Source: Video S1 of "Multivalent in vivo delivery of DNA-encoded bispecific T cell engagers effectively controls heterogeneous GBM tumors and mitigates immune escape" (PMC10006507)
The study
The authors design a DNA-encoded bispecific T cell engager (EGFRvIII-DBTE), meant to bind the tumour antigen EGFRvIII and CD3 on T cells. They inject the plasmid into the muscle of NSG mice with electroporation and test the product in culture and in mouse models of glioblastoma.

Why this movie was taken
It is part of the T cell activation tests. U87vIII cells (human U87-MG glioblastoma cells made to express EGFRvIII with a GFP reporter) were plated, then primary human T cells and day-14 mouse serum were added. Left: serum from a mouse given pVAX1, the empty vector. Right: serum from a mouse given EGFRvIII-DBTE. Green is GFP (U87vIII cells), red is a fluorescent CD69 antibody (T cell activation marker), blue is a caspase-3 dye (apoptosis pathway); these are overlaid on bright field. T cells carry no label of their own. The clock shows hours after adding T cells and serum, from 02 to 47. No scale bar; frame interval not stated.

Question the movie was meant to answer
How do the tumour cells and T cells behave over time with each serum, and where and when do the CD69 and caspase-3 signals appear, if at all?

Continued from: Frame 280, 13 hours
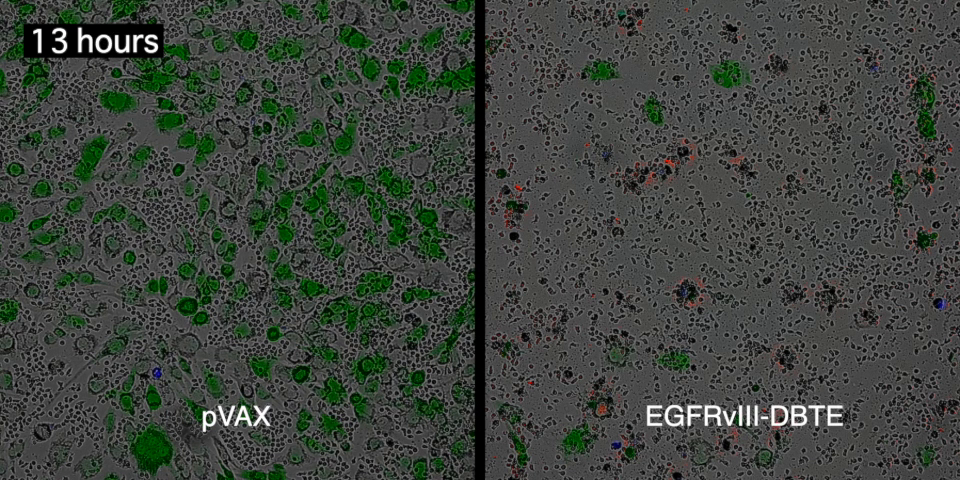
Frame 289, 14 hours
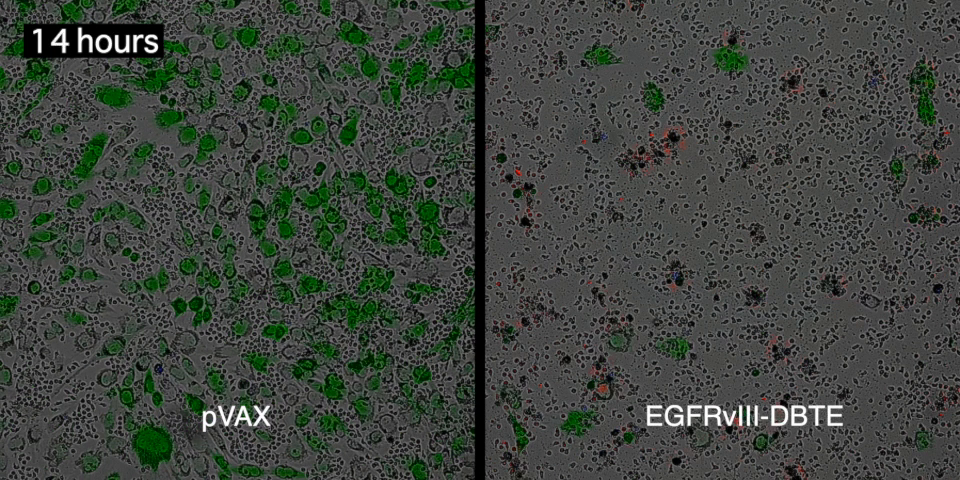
With DBTE serum, killing has nearly stalled: the GFP-positive area is unchanged from 13 hours, and most T cells roam free, about half of them elongated, as crawling T cells are. The clump that gained caspase-3 signal at 13 hours keeps that signal beside a dark, condensed body, but its CD69-positive ring is now only a patch on one side and the clump looks smaller. T cells may be leaving it, but one hour's change could equally be reshuffling of crawling cells or loss of CD69-stained debris. The CD69-positive chain persists without visible GFP, and its caspase-3 specks have largely gone, so CD69 here probably outlasts killing. Two isolated caspase-3 bodies have also vanished.

Several large, knobbly targets keep bright GFP with little CD69, so contact without strong triggering seems to leave them alive for now. One has a small CD69-positive clump against its edge, perhaps a fresh engagement. The dish image has shifted again, so shared displacement is not migration.

With pVAX1 serum, the tumour layer persists without CD69 rims, and the lone caspase-3 spot fades.

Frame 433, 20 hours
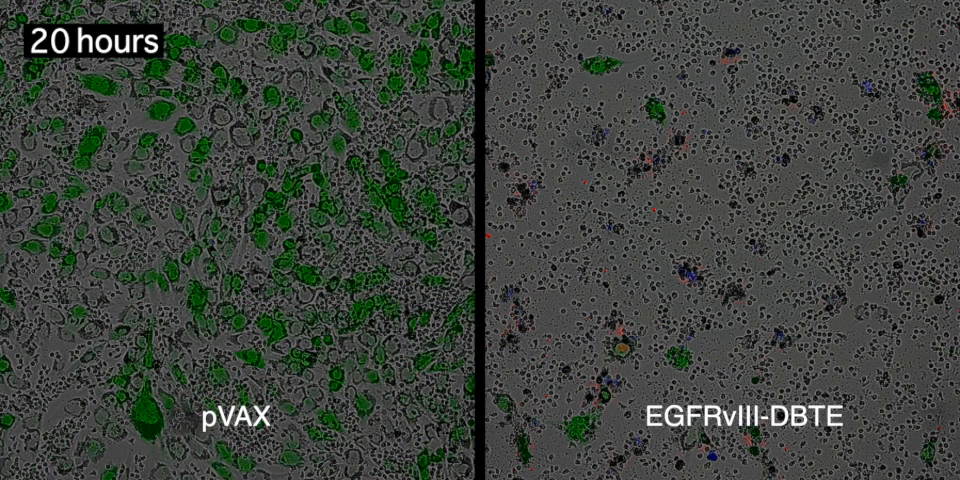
With DBTE serum, T cells break down one of the long-lasting U87vIII targets while the T cell population itself begins to settle. The large, knobbly cell that had a small CD69-positive clump against its edge at 14 hours holds its GFP to 16, shrinks to a small CD69-bordered remnant by 17 and loses it by 18, leaving a clump that later carries caspase-3 signal. This supports a fresh engagement. About ten other targets still hold GFP, so sensitivity remains uneven.

The share of elongated T cells falls from about half at 14 hours to a fifth at 20, so many crawling cells round up, perhaps because few targets remain to stimulate them or because the cells are tiring. T cells re-ring the mid-field clump with CD69 signal at 16 and 17 hours, so its loss at 14 was temporary. CD69 signal jumps across the dish at 17 hours, when bright field is also crisper, and drops back by 18, so that jump is probably partly optical; the trend remains downward. Caspase-3 signal now builds up and lasts for hours in GFP-poor clumps, suggesting apoptotic fragments or dying T cells. CD69 signal inside one pale tumour cell from 17 hours is probably antibody uptake or an overlying T cell.

With pVAX1 serum, the tumour layer persists without CD69 rims.

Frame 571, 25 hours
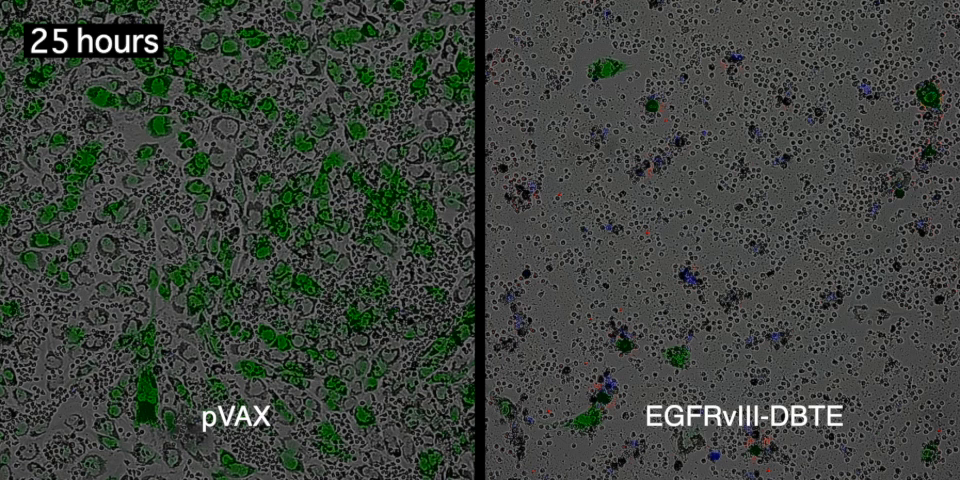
With DBTE serum, most T cells stop moving while the few U87vIII cells left wear down, each at its own pace. From 20 to 21 hours about 31% of T cells sit where one sat an hour before, and from 23 to 24 about 53%, against some 7% by chance; with pVAX1 serum the figure stays near 12 to 15%. The stationary cells are round, and few carry CD69. Loss of stimulation, exhaustion of the medium or T cell death could each explain this, and most show no caspase-3 signal.

The pale tumour cell carrying internal CD69 signal keeps its shape to 24 hours, then by 25 contracts into a small, GFP-dense body among T cells and caspase-3 specks. Such sudden contraction suggests late engagement and the onset of death. Another knobbly target becomes compact by 23 hours, while a third loses most of its GFP by about 22, probably after membrane leakage, beside a flat, GFP-poor cell. At least four larger targets still hold GFP.

CD69 signal thins further around most clumps, as expected if fewer targets re-trigger CD3. Caspase-3 area doubles in GFP-poor clumps, more than the few new tumour deaths can explain, so late dye uptake by corpses or dying T cells in the clumps is likely.

With pVAX1 serum, the tumour layer persists without clear CD69 rims; one large GFP-rich cell pulls in its rounded end, a shape change without loss of GFP.

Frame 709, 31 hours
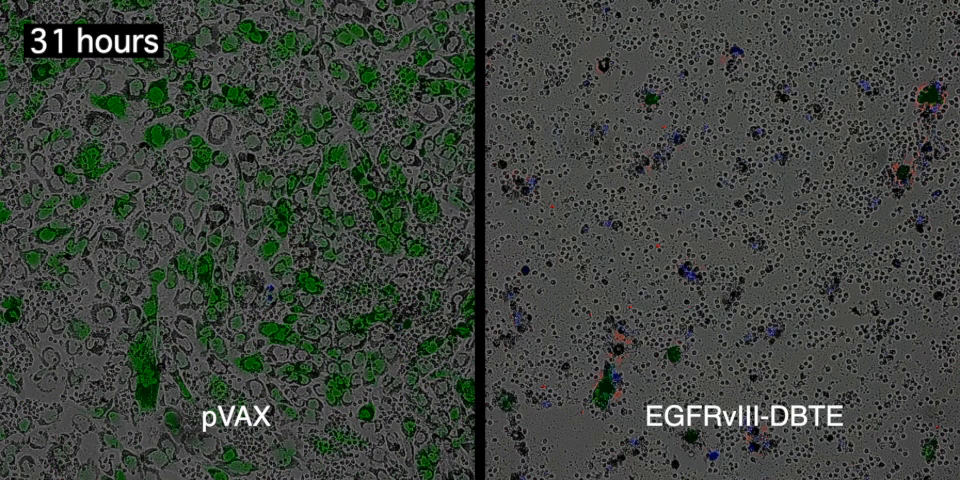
With DBTE serum, the remaining U87vIII cells collapse one by one although most T cells no longer travel: by 30 hours about 72% stay in place for an hour, against 18% with pVAX1 serum. Late attacks therefore probably come mainly from T cells already in contact or close by. One spread target carries several T cells and holds its GFP to 29 hours, contracts to a small GFP-filled body by 30, then by 31 is a dark body without visible GFP, edged by CD69 signal. Because T cells sat on it for hours, effective triggering or accumulated damage, rather than finding the target, seems to set the delay. In other solid tumour models, several sublethal hits close together can add up to death (PMC8410835).

A compact target loses GFP by 27 hours, yet CD69 signal beside it strengthens afterwards; another shrinks to a smooth, GFP-positive body by 29. A larger cell withdraws its long process and pulls toward a clump bearing CD69 and caspase-3 signal. Near the dish image's margin, a flat, GFP-poor cell contracts at 28 hours into a compact GFP-filled body ringed by CD69, and a GFP-rich neighbour gains rims too, so antibody depletion explains the earlier thinning poorly. A small GFP-positive body between them turns caspase-3-positive at 27; few other collapses show clear new signal, perhaps because that phase is brief.

With pVAX1 serum, the tumour layer persists without CD69 rims; one small caspase-3 spot suggests background death.

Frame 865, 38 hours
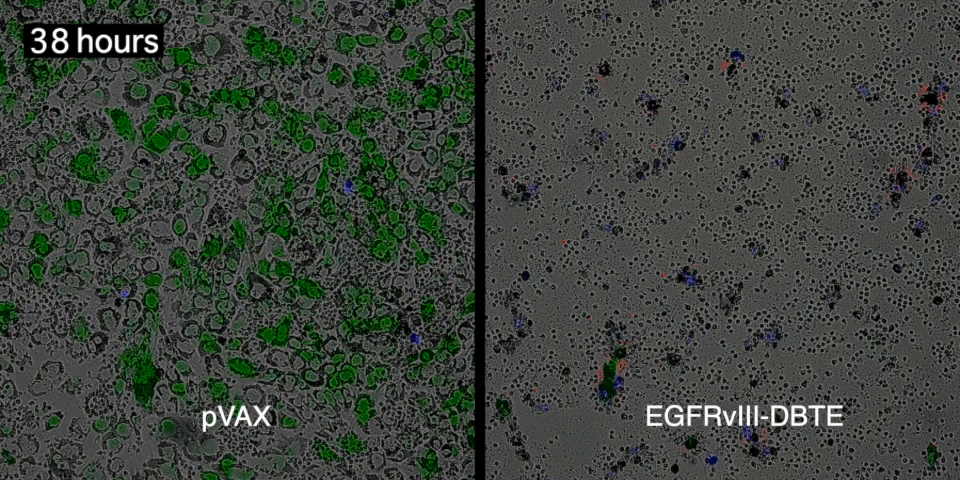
With DBTE serum, about four more U87vIII targets lose their GFP, leaving only a handful, while the surrounding T cells stay almost motionless: about 75% keep their place over an hour, and they look rounder and smaller than at 14 hours. Clearance at this stage therefore seems to depend on T cells already at the target. The CD69-ringed, GFP-rich cell near the dish image's margin darkens within an hour or two, and its similarly ringed neighbour fades by about 34 hours. Both leave dark clumps that keep CD69 signal and carry caspase-3 specks by 38, so the returning CD69 rims did precede killing. Two compact targets with little CD69 lose GFP later, by about 36 and 38 hours, perhaps by leakage after earlier injury. The cell that withdrew its process remains GFP-positive, though dimmer, among CD69-positive T cells and caspase-3 bodies, despite hours of apparent engagement; it may be less sensitive.

With pVAX1 serum, the GFP-positive layer stays dense without clear CD69 rims. One GFP-rich cell stretches, then rounds up by 34 hours, perhaps to divide. Caspase-3 spots are slightly more numerous at 38 hours but remain isolated and short-lived, consistent with background death.

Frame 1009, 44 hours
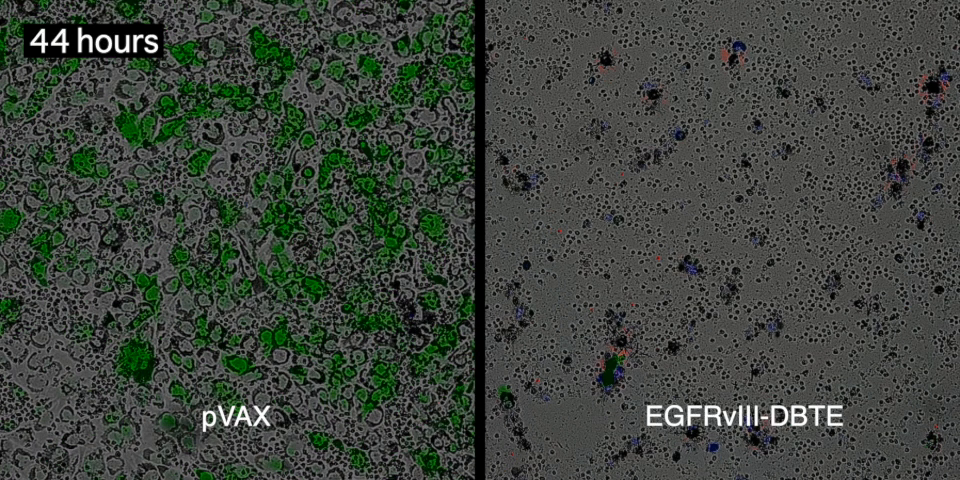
With DBTE serum, clearance is nearly complete: few U87vIII targets still hold GFP, new deaths are sparse, and T cells remain almost fixed in place. One compact target near the bottom of the field dims and becomes a dark clump, while another near the corner keeps its GFP until about 43 hours, then largely loses it by 44. At the opposite bottom corner a rounded, GFP-positive cell darkens between 41 and 44 hours, leaving a smear of GFP to one side and faint caspase-3 signal beneath. The long-engaged target draws back the GFP-filled extension that reached a neighbouring dark clump at 41 hours, but its core keeps GFP among CD69-positive T cells and caspase-3 bodies. That core may be less sensitive, or dying slowly without membrane failure. CD69 signal persists around clumps with no visible GFP, so it no longer marks attack on a living target by itself. Caspase-3 signal stays mostly in old clumps, fitting lingering corpses.

With pVAX1 serum, the tumour layer persists without CD69 rims. One rounded GFP-positive cell at 41 hours appears to break into grainy fragments by 42 and leaves a dark remnant, without visible caspase-3 signal. Together with brief caspase-3 spots elsewhere, this suggests background death that the dye undercounts.

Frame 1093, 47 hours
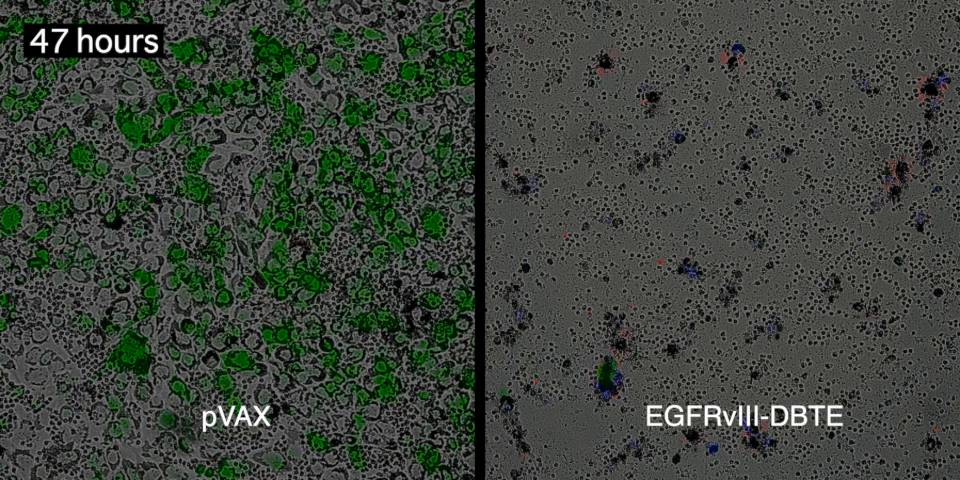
With DBTE serum, T cells have cleared nearly every U87vIII target: GFP-positive area is about 1% of its 2-hour value. The long-engaged survivor is now a compact body; its extension toward the neighbouring clump had broken into fragments by 45 to 46 hours and is almost gone at 47. CD69 signal thins between the two, while caspase-3 signal still wraps its base as it has for several hours. Contraction favours slow injury, but its GFP does not fall in this last hour, which argues against membrane rupture, and the caspase-3 signal could belong to attached T cells or fragments. At one bottom corner a darkened cell keeps only a smear of GFP. Elsewhere, old clumps change little. The separate T cells mostly lack CD69 signal and about 81% keep their place from 46 to 47 hours, round and smaller than during the attack. They may be quiescent without targets or dying; without a viability dye their state is unknown.

With pVAX1 serum, the dense GFP-positive layer persists among T cells without clear CD69 rims, despite a few dark remnants. Clearance therefore depends on something in DBTE serum, presumably the engager; without an EGFRvIII-negative target, this movie cannot establish antigen specificity.

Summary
EGFRvIII-DBTE serum appears to turn U87vIII cells into T cell targets, presumably because the engager bridges CD3 and EGFRvIII. At 2 hours T cells already crowd onto spread tumour cells. By 4–6 hours CD69 signal is two to four times commoner on T cells touching GFP-positive cells than on those farther off, while targets become compact and some show both GFP and caspase-3 signal. Killing comes as an early wave: GFP-positive area is about half its starting value by 5 hours and a fifth by 8, when caspase-3 bodies are most numerous. One mid-field target is ringed by CD69-positive T cells at 6 hours, smooth and double-positive at 8, and a dark remnant by 11. Killing nearly stalls from 11 to 16 hours; the survivors then collapse one at a time, leaving one prominent GFP-positive body at 47 hours. GFP loss alone is ambiguous, but here it accompanies contraction and dark remnants.

The T cells change too. With DBTE serum they elongate as if crawling, about half of them at 14 hours, then round up by 20 and stop: about 72–81% keep their place over an hour from 30 hours onward. With pVAX1 serum, T cells pack among tumour cells without clear CD69 rims and show no such standstill, and the GFP-positive layer persists to 47 hours.

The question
The movie answers this clearly for the overall difference between sera, and partly for the signals. With DBTE serum, CD69 signal favours tumour contacts convincingly from 4 hours (the margin signal at 2–3 hours is probably background), is strongest inside the field at about 5, halves by 9–10 and keeps thinning, with local returns near late targets at 28–31 hours. A dish-wide jump at 17 hours is probably partly optical. Caspase-3 signal is sparse at 2–3 hours, peaks at 7–8 partly in GFP-positive cells, nearly disappears at 10–15, then rises again in GFP-poor clumps and stays high, so the second rise does not track tumour killing. The 47-hour frame shows near-complete clearance. With pVAX1 serum, tumour cells persist, with no clear CD69 rims and only isolated caspase-3 spots; the 2-hour haze is background. T cell density differs between dishes, the identity of some dying cells is unclear, and antigen specificity is untested.

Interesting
1. T cells in the DBTE dish switch from crawling to near standstill between about 15 and 30 hours, after most targets are gone. Loss of stimulation, nutrient depletion or T cell death could explain it. The arrest is clear, its cause is not; adding fresh targets and a viability dye would separate these.

2. Some U87vIII cells carry T cells for many hours, then contract within about an hour (25 and 30 hours). Low EGFRvIII, late triggering or a need for repeated hits, as in other solid tumour models (PMC8410835), could explain the delay, and T cell arrest may lengthen it. Sorting cells by EGFRvIII level and imaging calcium in T cells would help.

3. Some targets stand nearly bare of T cells when caspase-3 and GFP signals overlap (5, 8 and 9 hours), which could free killers to attack again, but others lose GFP still buried under T cells. Low confidence; tracking labelled T cells at one-minute intervals would test it.

